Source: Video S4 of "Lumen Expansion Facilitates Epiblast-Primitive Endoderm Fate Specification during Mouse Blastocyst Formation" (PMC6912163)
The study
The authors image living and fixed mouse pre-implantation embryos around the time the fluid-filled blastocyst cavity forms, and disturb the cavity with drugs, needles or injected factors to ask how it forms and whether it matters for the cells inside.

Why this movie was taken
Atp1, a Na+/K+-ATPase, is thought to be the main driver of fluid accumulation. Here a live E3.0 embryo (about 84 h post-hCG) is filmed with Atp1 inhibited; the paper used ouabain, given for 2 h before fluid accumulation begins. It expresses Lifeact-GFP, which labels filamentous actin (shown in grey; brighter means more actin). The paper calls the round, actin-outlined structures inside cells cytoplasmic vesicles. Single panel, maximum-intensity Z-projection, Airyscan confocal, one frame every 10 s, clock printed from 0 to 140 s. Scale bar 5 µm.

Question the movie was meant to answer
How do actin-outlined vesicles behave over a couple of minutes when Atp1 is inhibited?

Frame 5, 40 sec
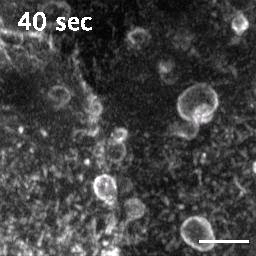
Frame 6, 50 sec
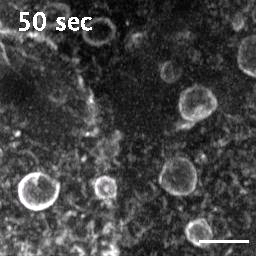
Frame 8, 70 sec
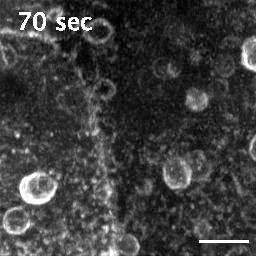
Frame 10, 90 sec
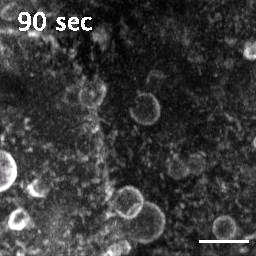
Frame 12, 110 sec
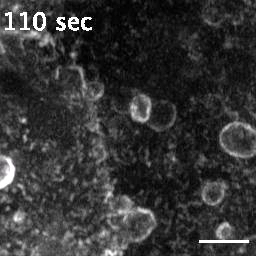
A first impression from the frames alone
Shells of 4 µm or more appear where no vesicle-sized dark hole is evident 10 s earlier. Frames: at 40 and 130 sec the cytoplasmic speckle looks continuous where shells about 4-4.7 µm across stand 10 s later. Inference: an uncoated vesicle that large should exclude cytoplasmic Lifeact and leave a void. The absence of a void weakens the favoured account, recruitment onto existing vesicles, and leaves room for rapid inflation of a membrane pouch (an inverse bleb or macropinocytic cup) that gains actin afterwards. A 4 µm sphere holds about 33 fL, so inflation would have to move that volume in under 10 s. Caution: a maximum projection can fill a void with actin from above or below.

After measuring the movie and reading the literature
Large actin shells appear without a visible hole
In one drug-treated and one untreated mouse embryo, most of the actin shells checked appeared inside cells with no dark hole visible ten seconds earlier, but flattening the image depth can hide such holes, so this cannot show whether the shells inflate or coat existing vesicles.

Just before the mouse blastocyst cavity opens, actin-outlined spheres flash up inside cells and shrink within about a minute. The source paper calls them vesicles being secreted. The first reader noticed large ones appearing where no hole is visible ten seconds earlier and suggested inflation.

What could not be tested comes first. There are no raw planes, membrane marker or fluid dye, so the mechanism is untested.

The appearance is real. The three named shells measure 3.5, 4.4 and 3.9 µm wall to wall, so only one reaches 4 µm. One frame earlier none of the three has a dark footprint (0.89-1.01 of the surroundings, 23rd-57th percentile). Across all eight shells tested in this movie, two did come out dark, one inside a larger old dark area and one with bright neighbours in its ring. In the untreated movie, 0 of 8 had an unusually dark footprint, although two showed a faint ring or arc beforehand. The pattern is therefore not limited to the Atp1-inhibited embryo; one embryo per condition cannot compare rates.

The missing hole carries little weight. Voids of 4 µm planted in the paper's own Lifeact stack were detected 97% of the time in a 4 µm projection but 28% at 8 µm and 17% at 10 µm. The movie's projected depth was not found. Five real uncoated dark patches, about 2-3 µm wide and of unknown identity, exist in that stack and fade by eye when projected. The published Fig 1F shows a dim dark patch where its shell later stands, which counts against inflation from nothing.

Timing does not decide. In lung cells actin coats fused vesicles in about 7 s, which at 10 s sampling also looks sudden.

Both figure time-lapses show profiles open to the cell contact, and two shells were faint at near-final size before brightening. Three others were already bright when first seen. These features fit a pouch or a just-fused vesicle. I put pouches at about 50% and coated vesicles at 40%.

The source figure already shows the abrupt onset, so I class the event as in the source paper. Inverse blebbing is an established idea in endothelium; I recall, but could not open, a later paper proposing it at this stage. What remains is the absent-void remark, a weak test. Imaging a membrane marker and extracellular dye at about 1 s per volume would decide: dye entering from the contact before actin, in a pouch that grows, means inflation; a dye-free full-size membrane sphere means a vesicle.

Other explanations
1) Actin coating an existing vesicle on fusion (about 40%). For: in lung type II cells a coat forms 7.4 ± 0.4 s after fusion (PMC4359923), within one frame here; the dark patch at 0 s in Fig 1F, about two thirds of shell width by eye; 5 uncoated dark patches in S3, identity unknown. Against: Fig 1C shows no matching patch at the shell position (a dark spot lies higher); no detectable void in 8 of 8 S2 shells, though projection could hide it. 2) Macropinocytic cup (under 5%): tracked shells shrink in place. 3) Shell drifting in from outside the imaged depth (about 5%): tracked shells move at most about 3 px per frame; z-drift untested. File artefacts: neighbouring-frame correlation 0.71-0.83, so no repeated frames; mean intensity falls 77 to 49, a gradual dimming that does not explain shells appearing.

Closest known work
Nearest opened: PMC6912163 (source): same events and abrupt appearance in Fig 1C/F, read as vesicle secretion; no void argument. PMC4359923 (opened): actin coats fused lamellar bodies in 7.4 s and then contracts; same sequence, different cell, known vesicle. PMC9944300 (excerpts): model of inverse blebs, fluid-driven inward membrane pouches, in endothelium, citing Gebala 2016 (not openable); same proposed mechanism, other tissue. PMC4686765 (abstract only): fusion pore precedes actin recruitment. Lead from memory only, not found in searches 14, 18, 19, 35, 39: Schliffka and colleagues, 'Inverse blebs operate as hydraulic pumps during mouse blastocyst formation', which I recall reporting inverse blebs filling and retracting within a minute at this stage. Left as new from what I opened: only the remark that no void is seen beforehand, which is a weak test.

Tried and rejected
Dark patch beside the 50 s shell as its precursor: offset, not under it. Dark area before the right-hand 140 s shell as a vesicle void: larger than the shell and at least 40 s old, though a void inside it cannot be excluded. Automatic dark-blob count in S3: top-ranked hits mostly look like the embryo exterior or large cavity, not used. Literature that might discuss inverse blebs in the blastocyst: no match in three papers.

